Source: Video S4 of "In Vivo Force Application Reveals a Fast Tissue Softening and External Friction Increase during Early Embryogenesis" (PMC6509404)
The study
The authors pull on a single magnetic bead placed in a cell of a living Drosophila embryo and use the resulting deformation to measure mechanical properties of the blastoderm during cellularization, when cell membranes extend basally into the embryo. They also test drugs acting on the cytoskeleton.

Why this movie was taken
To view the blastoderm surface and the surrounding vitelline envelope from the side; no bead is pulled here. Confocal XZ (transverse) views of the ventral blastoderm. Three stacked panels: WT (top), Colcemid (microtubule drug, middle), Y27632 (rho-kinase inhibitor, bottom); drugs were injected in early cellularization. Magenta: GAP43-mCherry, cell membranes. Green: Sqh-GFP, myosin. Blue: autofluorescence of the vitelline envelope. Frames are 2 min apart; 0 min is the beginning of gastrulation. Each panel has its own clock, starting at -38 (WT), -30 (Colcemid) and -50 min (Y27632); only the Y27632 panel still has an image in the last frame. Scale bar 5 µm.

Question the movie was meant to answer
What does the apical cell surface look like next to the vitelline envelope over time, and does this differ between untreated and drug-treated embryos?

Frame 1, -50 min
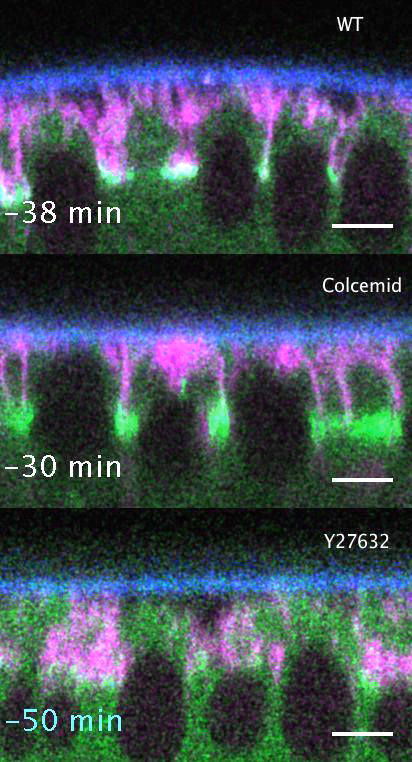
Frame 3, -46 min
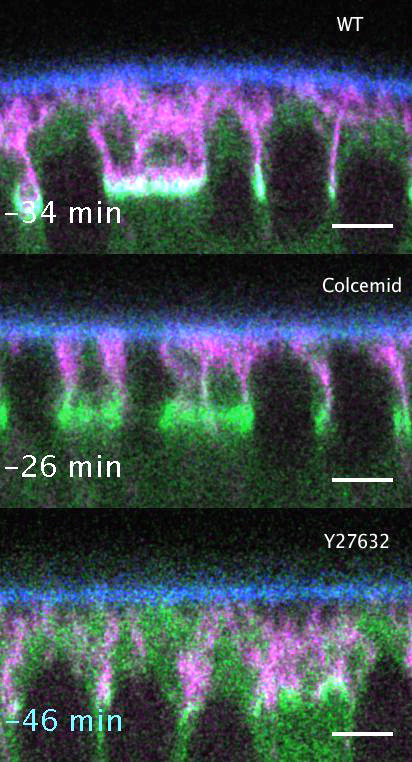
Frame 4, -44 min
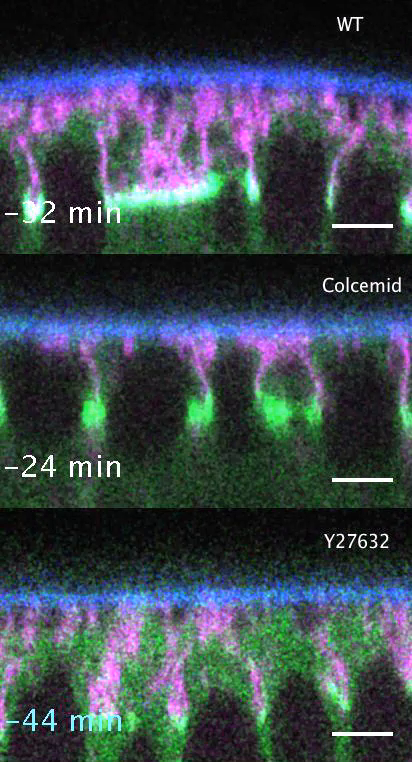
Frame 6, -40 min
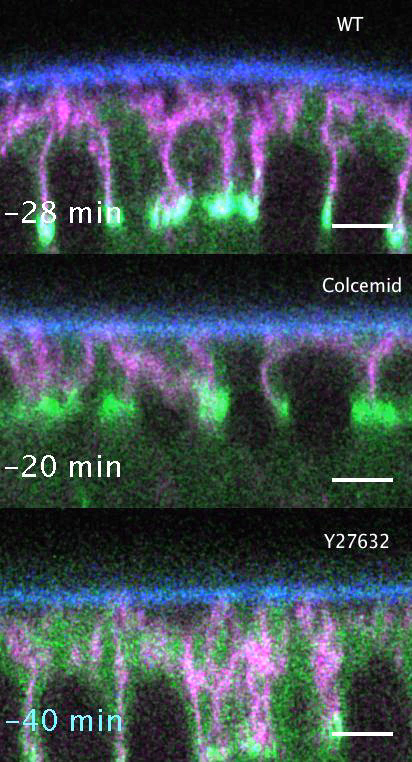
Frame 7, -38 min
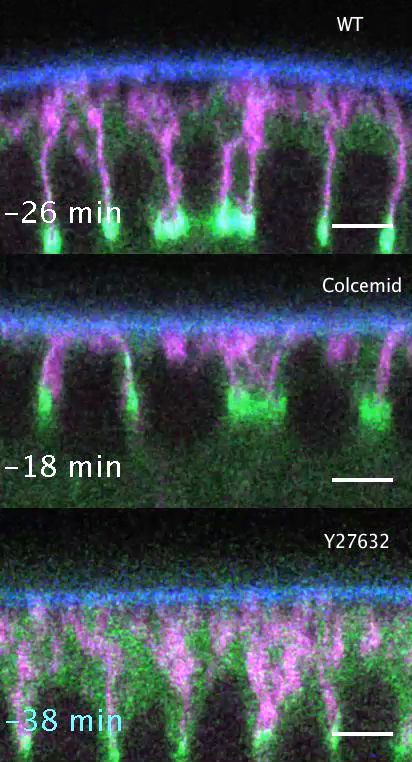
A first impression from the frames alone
Within each drug-treated embryo, furrows advance when tip myosin is weak and pause when it is strong. Seen: Colcemid tips stay near 7 µm while myosin is dense (frames 1-10). They then deepen to about 10.5 µm and beyond as tip myosin becomes dimmer and more spread out (frames 11-16). In Y27632 the order is reversed: furrows deepen from about 8 to 12-13 µm while tip myosin is faint (frames 1-6), then hardly advance while myosin foci and curved basal bands become brighter (frames 7-11). Counter-evidence: untreated furrows move fastest with bright caps, so myosin alone does not stop growth. Inference: when membrane supply is reduced or altered, tension in the front may brake furrow descent, whereas ample supply overcomes it. The notes explain the stall by delivery and the Y27632 myosin by partial inhibition, but do not join the two time courses.

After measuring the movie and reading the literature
Late furrow restart, without proof of myosin brake
In one embryo treated with a microtubule drug, stalled cell furrows restarted late while their tip myosin faded, but which change came first depends on how brightness is corrected, and the opposite pattern claimed for one rho-kinase-inhibitor embryo was not found, so the movie does not show myosin acting as a brake.

The decisive tests are missing: one embryo per condition, a single optical section, no tension or microtubule readout, and no other opened movie shows myosin. What follows says what is seen, not what causes it.

As the fly blastoderm divides into cells, membrane furrows grow inward behind a myosin-rich tip. The first reader proposed that in both drug-treated embryos furrows move when tip myosin is weak and pause when it is strong, because tension brakes the front when membrane supply is low.

In the one Colcemid embryo the description holds. Tips stall at about 6.6-7.3 um until frame 9, then descend to 12.5 um while raw tip signal falls from above 200 to about 150. Which comes first is not settled. Of nine brightness measures, the raw ones leave the stall range at frames 10-11 by a few percent, several corrected ones at frame 13, two only at frame 14 and one never; six of nine anticorrelate with speed. I withdraw my earlier statement that speed-up precedes fading. Four of four tracked furrows dim between frames 11 and 13 as they speed up, which fits the reader, but dimmer furrows are not the faster ones and frame-to-frame changes are unrelated. Two series that both trend with time cannot show cause.

The one Y27632 embryo does not supply the claimed mirror image. Tips deepen early, but brightness relative to cytoplasm is the same in 29 tip objects before and 25 during the supposed pause. The brighter look is strongest in frames 8 and 11, when wide bands of the front cross the section. Most tips then lie within about two micrometres of the image edge, in changing cells; a mild slowing remains possible. The paper's mean of three Y27632 embryos shows no pause. The one untreated embryo accelerates with bright, partly saturated caps.

The likeliest account of the Colcemid embryo is overlap of two late, developmentally timed events, perhaps helped by fading drug. Published controls show tip myosin falling late in cellularization and basal myosin falling faster in ventral cells. This is inference; a brake remains compatible with this embryo.

The general idea is in print. Losing GRAF or raising RhoGEF2 raises tip myosin and delays or slows furrows, though lowering RhoGEF2 leaves speed normal. The source paper plots lengths in Fig S2E and says Colcemid abolishes elongation; Fig S4C shows no late Colcemid lengthening. In the passages read it does not link myosin to speed. What is left as new is only the overlap in one Colcemid embryo.

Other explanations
1) Myosin tension brakes descent when supply is low (about 15%). For: Colcemid anticorrelation and dimming in 4 of 4 tracked furrows; raised Rho activity slows furrows genetically. Against: no relation between changes, dimmer furrows not faster, no Y27632 brightening in 54 tip objects, WT fastest with bright caps. Sqh-GFP level is not tension, so this is untested rather than excluded. 2) Colcemid wearing off (about 30%, compatible with the clock account): late gradual restart; no microtubule marker. 3) Scattering or bleaching as whole cause of dimming (about 20%): deep background falls 59 to 45 and tip/just-below shows no drop; against, most other corrected measures still drop at f14 and WT caps stay bright at 13 um. 4) Spreading or ring closure redistributes the same myosin (about 25%): depth spread widens from about 0.5 to 1.9 um at f15-16; one XZ plane cannot measure the total.

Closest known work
Nearest: PMC8081525 (GRAF, eLife 2021; opened). Same: higher tip myosin/Rho activity extends the slow phase or slows furrows (Graf mutant, RhoGEF2 overexpression); control Sqh falls late. Counter: RhoGEF2 RNAi leaves speed normal. Different: no Colcemid in the parts read. PMC6276876 (Krueger 2018; opened): keeping basal myosin up slows ventral cell lengthening; differs in stage and has no microtubule drug. PMC4958320 (He 2016; opened by keyword; no colcemid or Y-27632 hit). PMC4825652 (Drak; abstract only). Figard 2013 (PMC3888437) was not in the open collection and Royou 2004 was not found by search: unread. Left as new: only the overlap of late restart and dimming in one Colcemid embryo.

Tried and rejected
My first report said furrows sped up before myosin faded, from one normalisation. Withdrawn: 9 brightness measures disagree on order. Laterally averaged green peak for Y27632 locked onto cytoplasm. Threshold area in Colcemid rejected because the reference falls when nuclei enter the section. Lag correlations on 16 points unstable. Per-furrow tracking restricted to Colcemid f11-14 and WT f1-6, since cells in section change elsewhere.

